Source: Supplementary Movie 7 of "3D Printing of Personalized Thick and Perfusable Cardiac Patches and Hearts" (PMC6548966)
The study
The authors mix cardiac cells with a hydrogel made from decellularized omentum (fatty tissue) and extrude it as a bioink in crisscross layers to make cardiac patches. Some patches also contain printed vessels, made with endothelial cells in sacrificial gelatin. The cardiac cells are either human iPSC-derived cardiomyocytes or neonatal rat cardiac cells; which were used here is not stated.

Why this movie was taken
It is part of the functional test of the patches in culture. The tissue was loaded with the calcium dye fluo-4 AM (green, brighter when calcium rises) and filmed on an inverted fluorescence microscope. Single panel, near view. Calcium videos were acquired at 100 frames per second; this file has 72 frames, no printed clock, and its playback relation to real time is not given. Scale bar 100 µm if this is Movie 7 (or 5), 500 µm if Movie 6. The dark opening and dark region at right are not labelled.

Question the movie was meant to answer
Does the calcium signal in the printed tissue change over time, and if so, where and in what pattern?

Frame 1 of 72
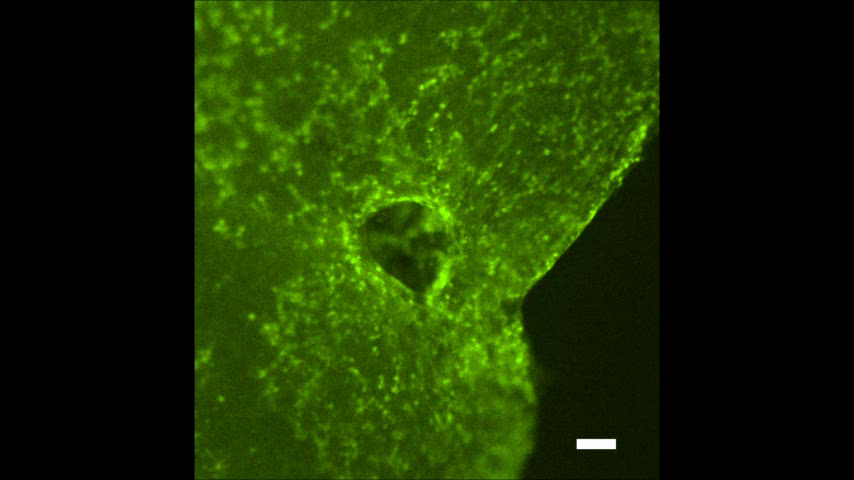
This is a slab of engineered heart tissue: cardiac cells, human or rat, held in a hydrogel of decellularized omentum that replaces their native matrix. In working cardiomyocytes, an action potential opens L-type calcium channels, and the entering calcium triggers further release from the sarcoplasmic reticulum. Cytosolic calcium rises quickly, activates the myofilaments, then falls as SERCA and the sodium-calcium exchanger clear it. Gap junctions pass the excitation on, so a well-coupled patch should brighten together or as a travelling wave. Fluo-4 tests this, asking whether cells scattered through a gel have joined into one electrical tissue.

In this frame the cells have loaded dye and hold it, which suggests that many are alive. They sit as small bright bodies, singly and in chains, of a size that fits single cells. The study's wide-view film shows this same opening and edge beside a 500 µm bar, so the bar here is 100 µm and the opening is a little over 200 µm across. Cells are crowded and elongated around the opening and along the free edge, where rows run roughly parallel to the border, probably because tension there aligns them. The opening, crossed by faint deeper strands, could be a gap in the printed lattice or a vessel lumen. The brighter rims may reflect cell density or thickness rather than higher calcium. One frame cannot tell rest from a transient, so this is only a reference level.

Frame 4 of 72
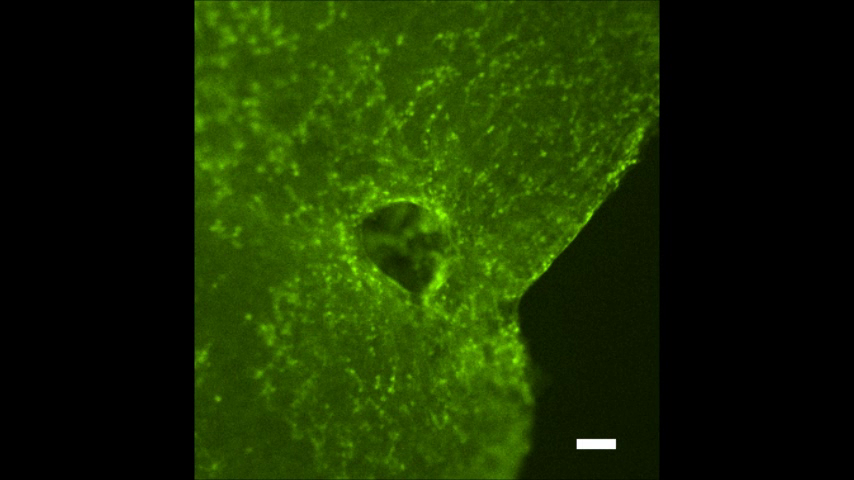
The patch is in the falling phase of a calcium transient while it is also moving. Fluo-4 signal drops at each step in scattered cells, in the rows beside the free edge and in the diffuse tissue between them. No dimming front crosses the field, so cells everywhere seem to be clearing calcium, probably through SERCA and the sodium-calcium exchanger. That would fit coupled excitation, though the upstroke is not seen and bleaching could add to the loss.

The cells, the opening's rim and the free edge also shift away from the empty side, by about 9 µm near the notch and less in the tissue behind the upper free edge. This is mostly travel of the whole patch. Within the upper tissue the cells move slightly apart, by roughly half a percent in area, so the muscle there seems to be letting go rather than shortening further. The pull is therefore probably from tissue outside the view, although passive drift is also possible. Because the signal has fallen since frame 1, that frame was probably not a resting level.

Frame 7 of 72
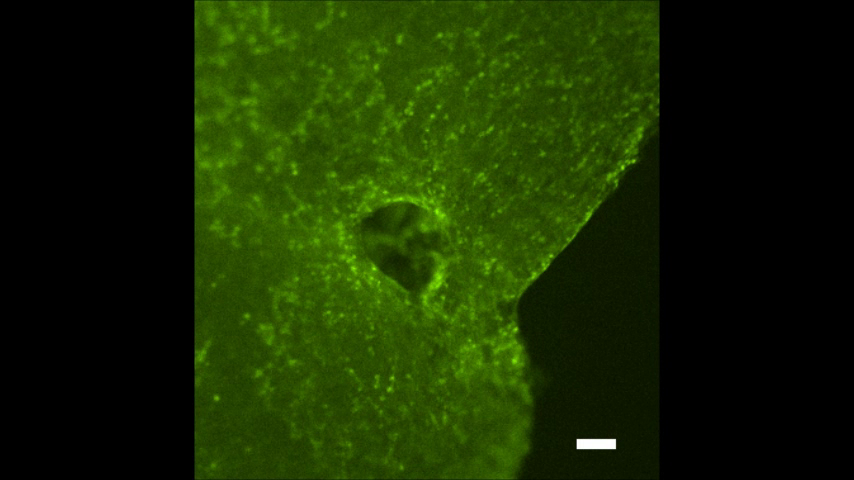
The patch is still clearing calcium. Fluo-4 signal keeps falling in scattered cells, along the free edge and around the opening, with no region brightening and no dimming front. Both the cells and the haze between them lose signal, so calcium is probably also falling in cells below the focal plane, whose light makes up part of that haze. SERCA and the sodium-calcium exchanger remain the likely cause; bleaching would also dim everything together, and only a later rebound will separate the two.

Travel has nearly stopped: the opening's rim and the notch creep only 2–3 µm further from the empty side, and the cells behind the upper free edge have stopped or begun to return. Meanwhile the tissue itself is lengthening, as neighbouring cells move apart by a further 0.5–1% in area both above and below the opening. The muscle in view therefore seems to be relaxing even though the patch as a whole is still held to one side.

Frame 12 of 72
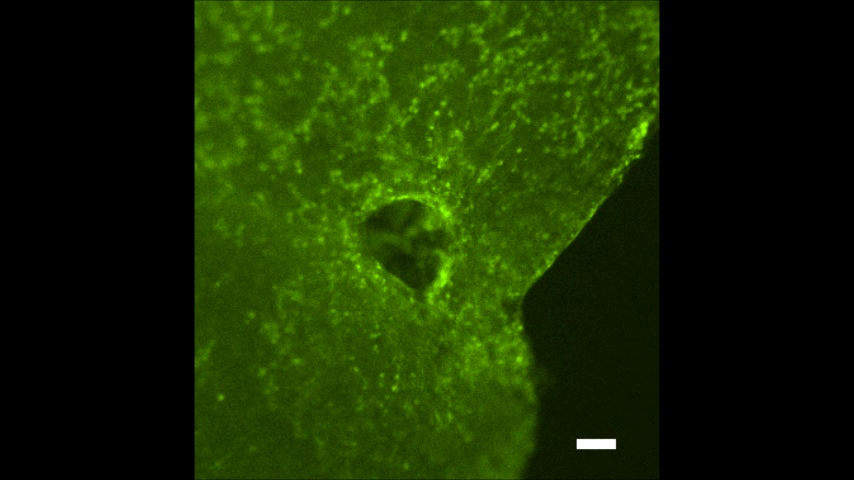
A new calcium transient is spreading through the patch. After Fluo-4 signal bottoms out, the tissue behind the upper free edge brightens first, at frame 10, followed by the cell cluster on that edge. By the current frame the rise has reached the opening's upper rim and the cells beyond it, and has begun in the bridge, the lobe past the notch and the tissue below the opening, which are still well short of their peak. This staggered recruitment fits action potentials passing between cells through gap junctions, each releasing sarcoplasmic reticulum calcium. The wave enters from the field's upper border, and in the wide-view film of the same tissue the calcium rise is already under way about a millimetre upstream several frames earlier, so its pacemaker or stimulus lies outside this view. The rebound shows that bleaching alone cannot explain the earlier dimming, which was probably the previous beat's decay.

The patch also swings back toward the empty side by about 12 µm, starting before calcium rises here, as expected of recoil after the previous beat. In the upper tissue, which has just fired, cells are already drawing closer together by about 1% in area, so local shortening begins soon after local calcium release.

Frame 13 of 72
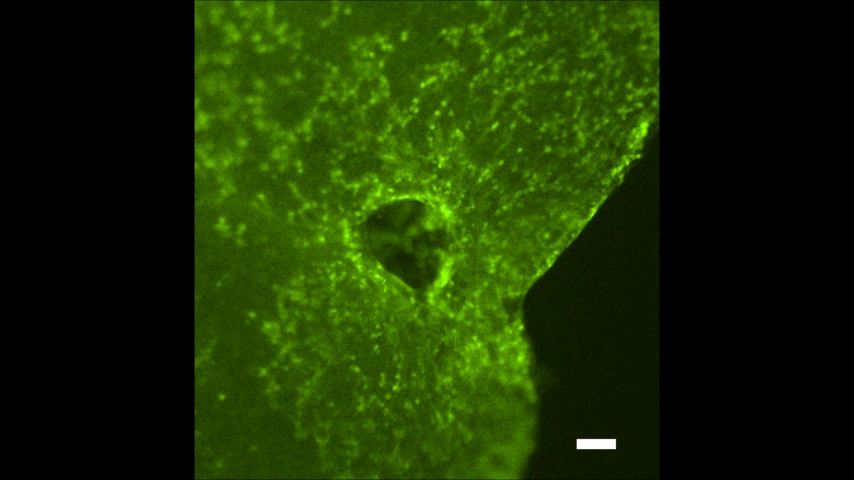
The excitation wave passes the opening and completes most of its spread beyond it. In a single step Fluo-4 signal climbs to near its peak in the cells below the opening, in the bridge between it and the free edge, and in the lobe past the notch. Cells on the opposite flank also brighten, so the action potential probably travels around both sides of this non-conducting gap and continues as one wave. The thin edge strip between the upper cluster and the notch also rises only now, although its neighbours about 200 µm up the edge fired roughly two frames ago; excitation probably crosses a poorly coupled stretch there or arrives by way of the tissue beside the opening. The far lower corner, away from the free edge, stays comparatively dim, either because the wave has not arrived or because it holds fewer cells in focus. Tissue activated earlier remains bright, as expected when calcium release is fast and clearance slower.

The upper tissue keeps shortening, while the newly recruited tissue has hardly begun and the notch barely moves. Each region therefore seems to contract after its own calcium release, which fits normal excitation–contraction coupling. Without a known frame interval, conduction velocity cannot be calculated.

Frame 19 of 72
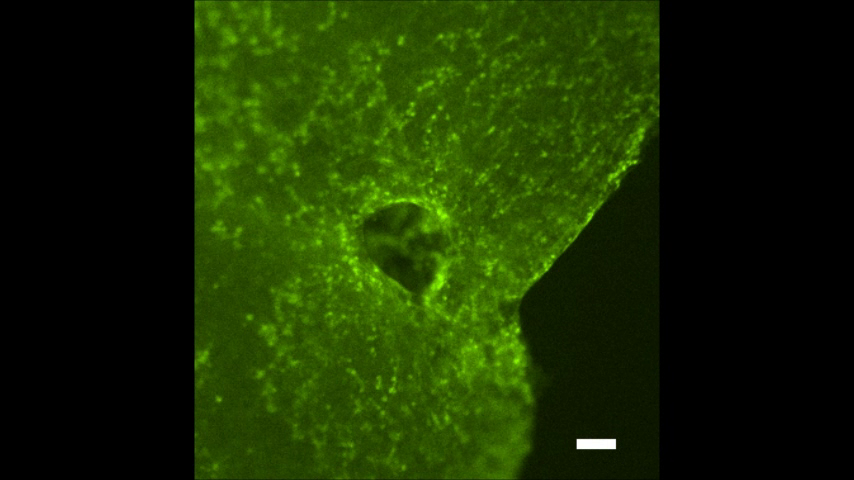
The patch passes its calcium peak, and shortening spreads through it in the order the cells fired. Fluo-4 signal stays high below the opening and in the lobe past the notch for the first few frames, then falls across the field. The tissue near the upper free edge, which fired first, dims earliest and most, while the lobe still holds more signal. Recovery therefore seems to follow roughly the order of activation, as expected if each cell clears its own transient through SERCA and the sodium-calcium exchanger. The far lower corner and a cell cluster at the patch's far flank brighten only at frames 14–15, one to two frames after the rest, so the wave reaches that side last.

The upper tissue is most shortened around frames 14–17, by about 2% in area, and is lengthening again by the current frame. Tissue below the opening is most shortened around frames 17–18, by about 1%, when its calcium is already falling. Force probably lags because crossbridges take time to cycle and must stretch the compliant gel. From about frame 16 the whole patch also swings away from the empty side by about 9 µm, the direction seen at the start, which makes steady drift unlikely.

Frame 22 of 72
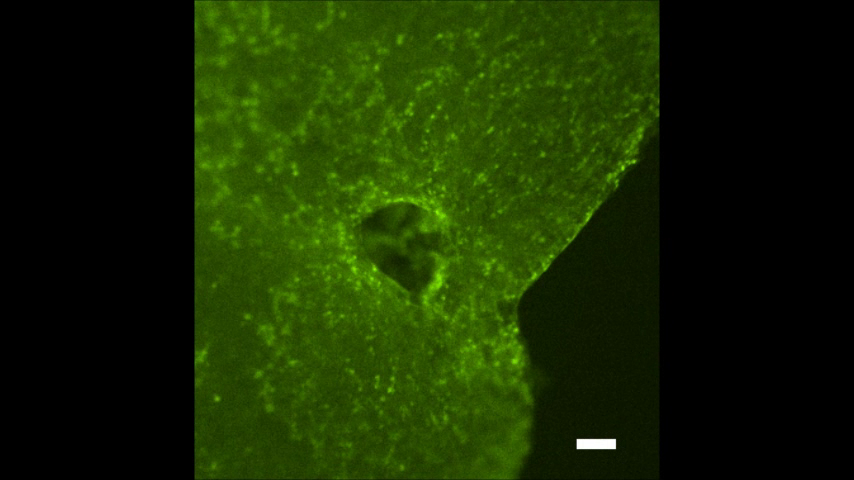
The patch is relaxing locally while its cells clear calcium, and it is still being carried to one side. Fluo-4 signal falls across the whole field, and the loss now extends clearly into the late-activated tissue below the opening and the lobe past the notch, though the lobe stays somewhat brighter. The recovery that began near the upper free edge is therefore catching up here, probably as SERCA refills the sarcoplasmic reticulum and the sodium-calcium exchanger exports the rest.

The notch, the opening's rim and scattered cells keep moving away from the empty side, by about 4 µm. Yet cells within the upper tissue move apart by nearly 1% in area, and those below the opening also begin to spread, so this travel is not shortening of the muscle in view. Later-firing tissue outside the view probably pulls the patch, or the whole piece swings in its dish.

This stage closely repeats frame 7, in calcium as well as in position, which suggests a beat about 15 frames long; another upstroke from the same edge would test that. The modest dimming alone cannot show whether calcium has reached its resting level.

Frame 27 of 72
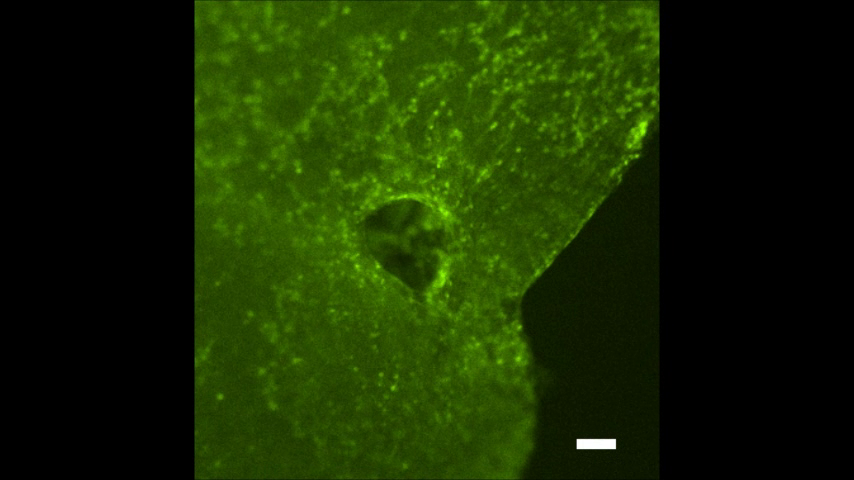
A second beat begins: after Fluo-4 signal sinks to its low point, calcium rises again in the tissue behind the upper free edge and in the cell cluster on that edge, then spreads to the opening's upper rim. Cells below the opening and in the lobe past the notch are still dim. This repeats the earlier wave's route, favouring a regular pacemaker or stimulus outside the view over random local firing. Chains of cells barely visible at the low point light up together, suggesting coupled cardiomyocytes. The front advances unevenly, reaching the opening while the thin edge strip nearer the notch changes little, as though conduction along the edge is delayed.

The patch swings back toward the empty side by about 8 µm, starting before this beat's calcium rise. By the current frame the upper tissue, already active, is shortening by about 1% in area, while tissue below the opening is fully relaxed.

The wave reached this stage at frame 12, so the cycle is about 15 frames. At 100 frames per second that would be about 400 beats per minute, so the file has probably been subsampled.

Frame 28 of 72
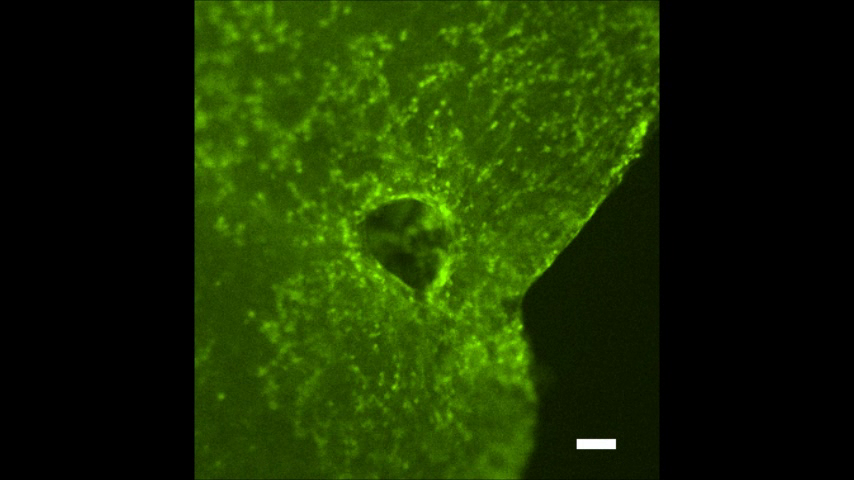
The second wave has now crossed most of the excitable tissue: in one step Fluo-4 signal jumps in cells below the opening, in the bridge between it and the free edge, and in the lobe past the notch. Chains of cells below the opening that were nearly invisible light up together, as expected if gap junctions carry the action potential from cell to cell and each releases its own stored calcium. Cells on the opposite flank brighten too, so conduction again seems to pass both sides of the opening. Tissue near the upper free edge, which fired first, gains little more.

The edge strip near the notch also brightens only now, with the tissue below the opening and well after the edge just above it, so the delay along that edge repeats. The far lower corner is still dim, as it was at this stage of the last beat, when it fired one to two frames later.

The same step occurred at frame 13, supporting a 15-frame cycle and a stable conduction route. The upper tissue is already shortened, while the tissue that has just fired is only starting to shorten, so force follows calcium region by region.

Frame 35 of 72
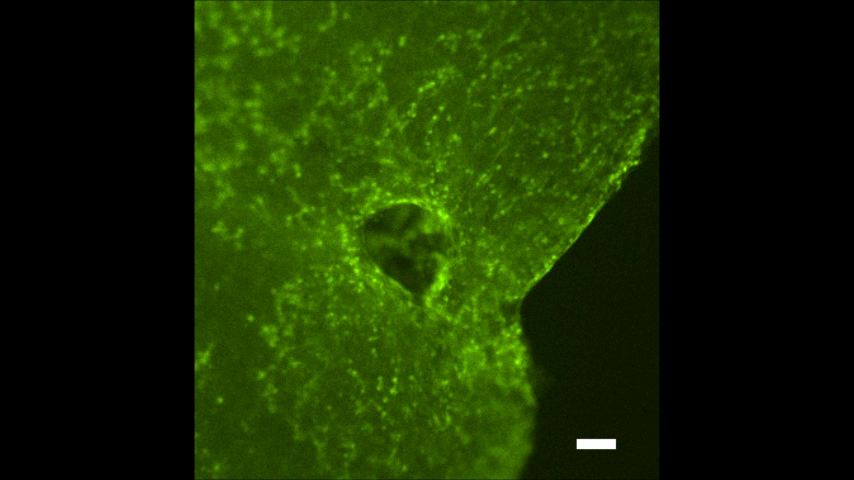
The patch goes through the second beat's calcium peak and into decay, and the muscle reaches its greatest shortening. Fluo-4 signal stays high around the opening and in the lobe past the notch for the first few frames. It then drops, most strongly in the early-firing tissue near the upper free edge, while the lobe keeps more. That repeats the first beat's order and fits each cell clearing its own release, probably mainly through SERCA.

A cell cluster at the patch's far flank and cells in the far lower corner brighten at frames 29–31, again one to two frames after the rest. They do so before much sideways movement, so late firing explains this better than a change of focus.

The upper tissue is most shortened around frames 31–32, by about 2% in area, and then lengthens; the tissue below the opening holds about 1% through the later frames. From about frame 30 the whole patch also slides roughly 12 µm away from the early-firing end and, later, a little from the empty side. The opening travels with little change of shape, so most of this motion is the patch being carried rather than the opening being squeezed.

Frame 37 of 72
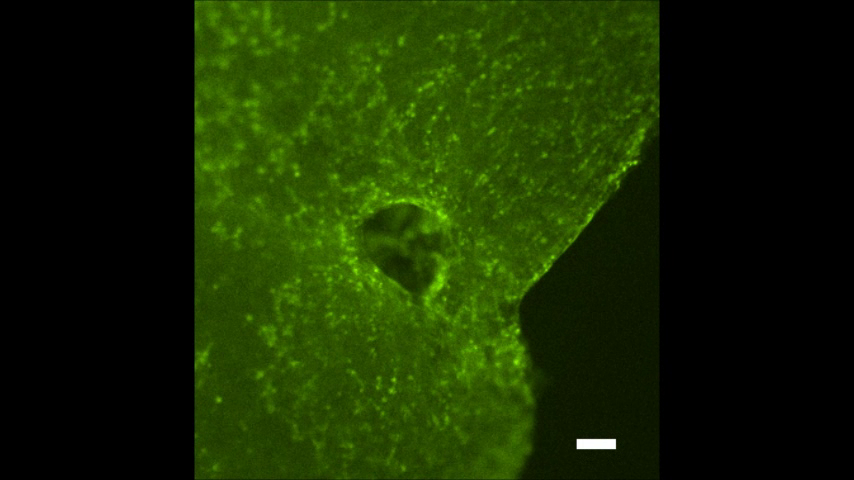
The patch is in the shared recovery phase of its second beat: cells go on clearing calcium while the muscle in view relaxes. Fluo-4 signal falls at each step in the tissue near the upper free edge, in the bridge beside the opening, below the opening and in the lobe past the notch. The late-activated cells are therefore now declining too, as in the first beat, though the lobe still keeps more signal. The late-firing cells in the far lower corner stayed bright for several frames and now fade with the rest, as expected of an ordinary transient that began late.

The notch, the opening and cells well away from the free edge all shift about 1–3 µm further from the empty side. At the same time the upper tissue lengthens by more than half a percent in area, so this travel is not local shortening; the pull probably comes from tissue outside the view.

This stage resembles frame 22, fifteen frames earlier, in the order of recovery, although the sideways swing is less far along than it was then.

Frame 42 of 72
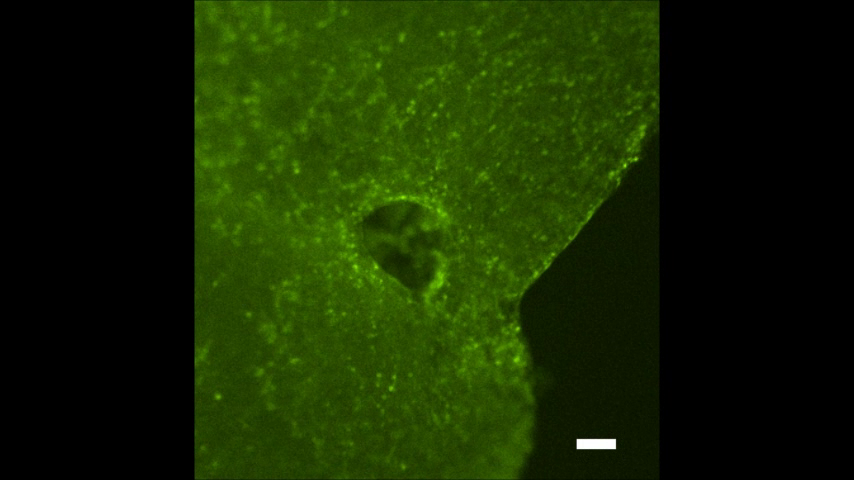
The second beat's calcium transient runs down to its low point as cardiomyocytes finish clearing what they released. Fluo-4 signal falls gradually in the tissue behind the upper free edge, in the bridge beside the opening and, most noticeably, in the cells below it, where many chains fade into the haze. The lobe past the notch keeps more signal, as expected for tissue activated late, though dense or thick tissue there would also look brighter.

A third wave has not arrived: the upper tissue stays flat at the last step. By the 15-frame count the front should already be at the opening's upper rim, so this interval is longer and the rhythm not perfectly regular.

The muscle in view relaxes almost completely, its cells returning to nearly their full spacing. The patch reaches its furthest point from the empty side around frame 40 and then starts back, and the notch, the opening and the deeper cells all slide together about 6 µm toward the early-firing end. Movement this uniform shows little local strain and fits elastic recoil of the gel as crossbridges detach.

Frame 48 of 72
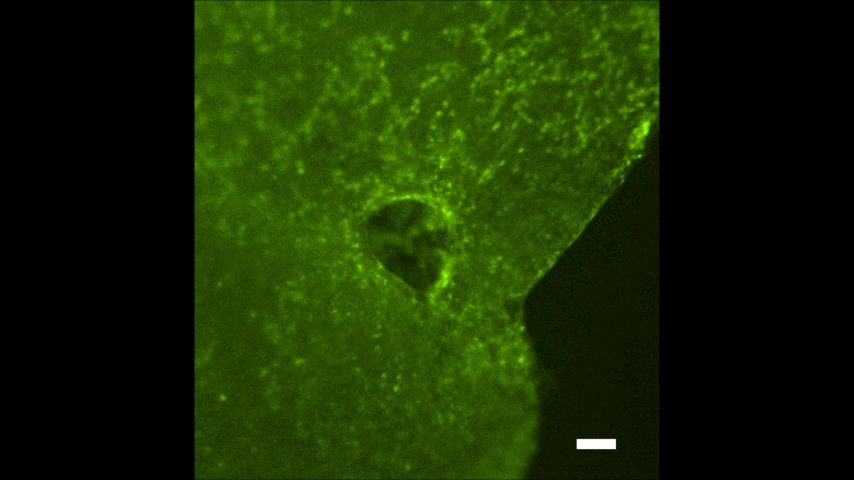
A third excitation wave enters the patch after a longer pause. Fluo-4 signal stays low for about three frames. Calcium then rises first in cells behind the upper free edge, a step later in the cell cluster on that edge, and by the current frame at the opening's upper rim and in tissue on its opposite flank. Chains of cells light up together, as expected of coupled cardiomyocytes. Tissue below the opening, the strip near the notch and the lobe past it are still dim or only starting to rise, so the route again matches the earlier beats.

This stage came at frames 12 and 27, so the interval has lengthened from 15 to about 21 frames. Calcium also ran down further before this beat than before the last, so the pause is probably real rather than an effect of dropped frames. In the wide-view film the tissue about a millimetre upstream also waits, firing only around frames 42–43, so no blocked wave was hidden there. A spontaneous pacemaker with variable timing is the likely reason; rat cardiomyocyte monolayers can show variable intervals and occasional pauses (PMC4452796).

The patch swings back toward the empty side by about 12 µm, mostly before local calcium rises, which fits recoil. In the last step the active upper tissue is already shortening and may add to it.

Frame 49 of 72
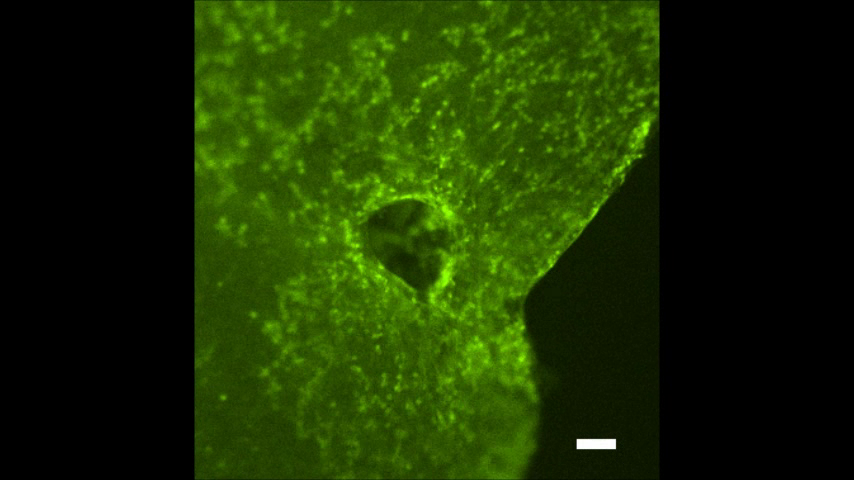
The third excitation wave sweeps through most of the remaining tissue in a single step. Fluo-4 signal jumps in the bridge beside the opening, the strip leading to the notch, the chains below the opening and the cells of the lobe, while cells on the opposite flank brighten too. The upper tissue gains little more, as expected where calcium release began earlier.

The same step followed the same stage at frames 13 and 28. The longer pause therefore changed when the beat began, but not visibly how it spread, which suggests a variable pacemaker feeding a stable gap-junction-coupled route. Delays shorter than one frame would be missed.

The lobe's smoother far end makes about two-thirds of its rise in this step, a little behind the rest, and the far lower corner has barely begun, as in the earlier beats. The upper tissue near the free edge is already shortening strongly, while the tissue that has just fired has hardly started and the notch stays still, so force again follows calcium region by region.

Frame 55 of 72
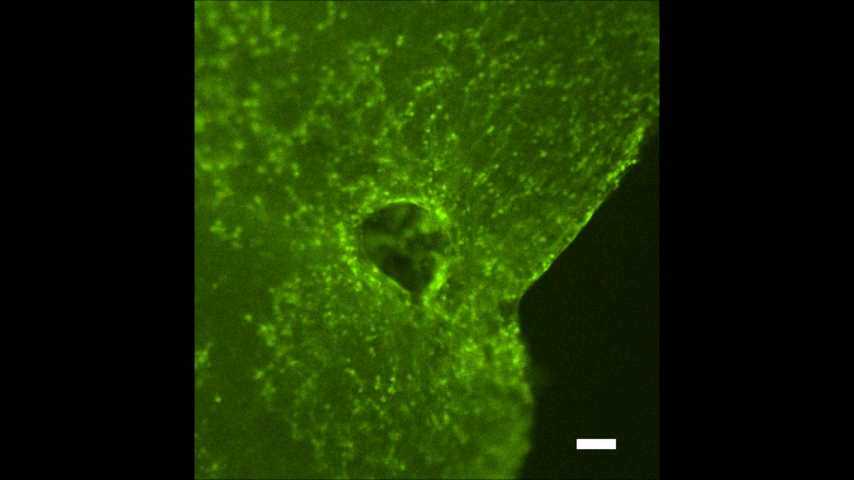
The third wave reaches its last tissue while cells that fired first are already recovering. Fluo-4 signal stays high around the opening for a few frames, and meanwhile a cell cluster at the patch's far flank, hardly visible at the previous frame, lights up at frames 50–51. The far lower corner and the lobe's smoother far end also gain signal, and later the tissue behind the upper free edge dims.

The cluster brightens when the tissue has barely moved, and it lagged in the same way in both earlier beats, so slow or indirect conduction is more likely than a focus shift. Sparse gap-junction contacts could delay these cells. In the wide-view film the corner belongs to a broader expanse that fires equally late.

The upper tissue is most shortened around frames 50–54, by about 2% in area, and is letting go by the last step; tissue below the opening reaches about 1% at frames 52–55, as its calcium falls. From frame 52 the whole patch also swings about 15 µm from the empty side, further than in the second beat. The longer pause therefore leaves the order of release, shortening and recovery unchanged.

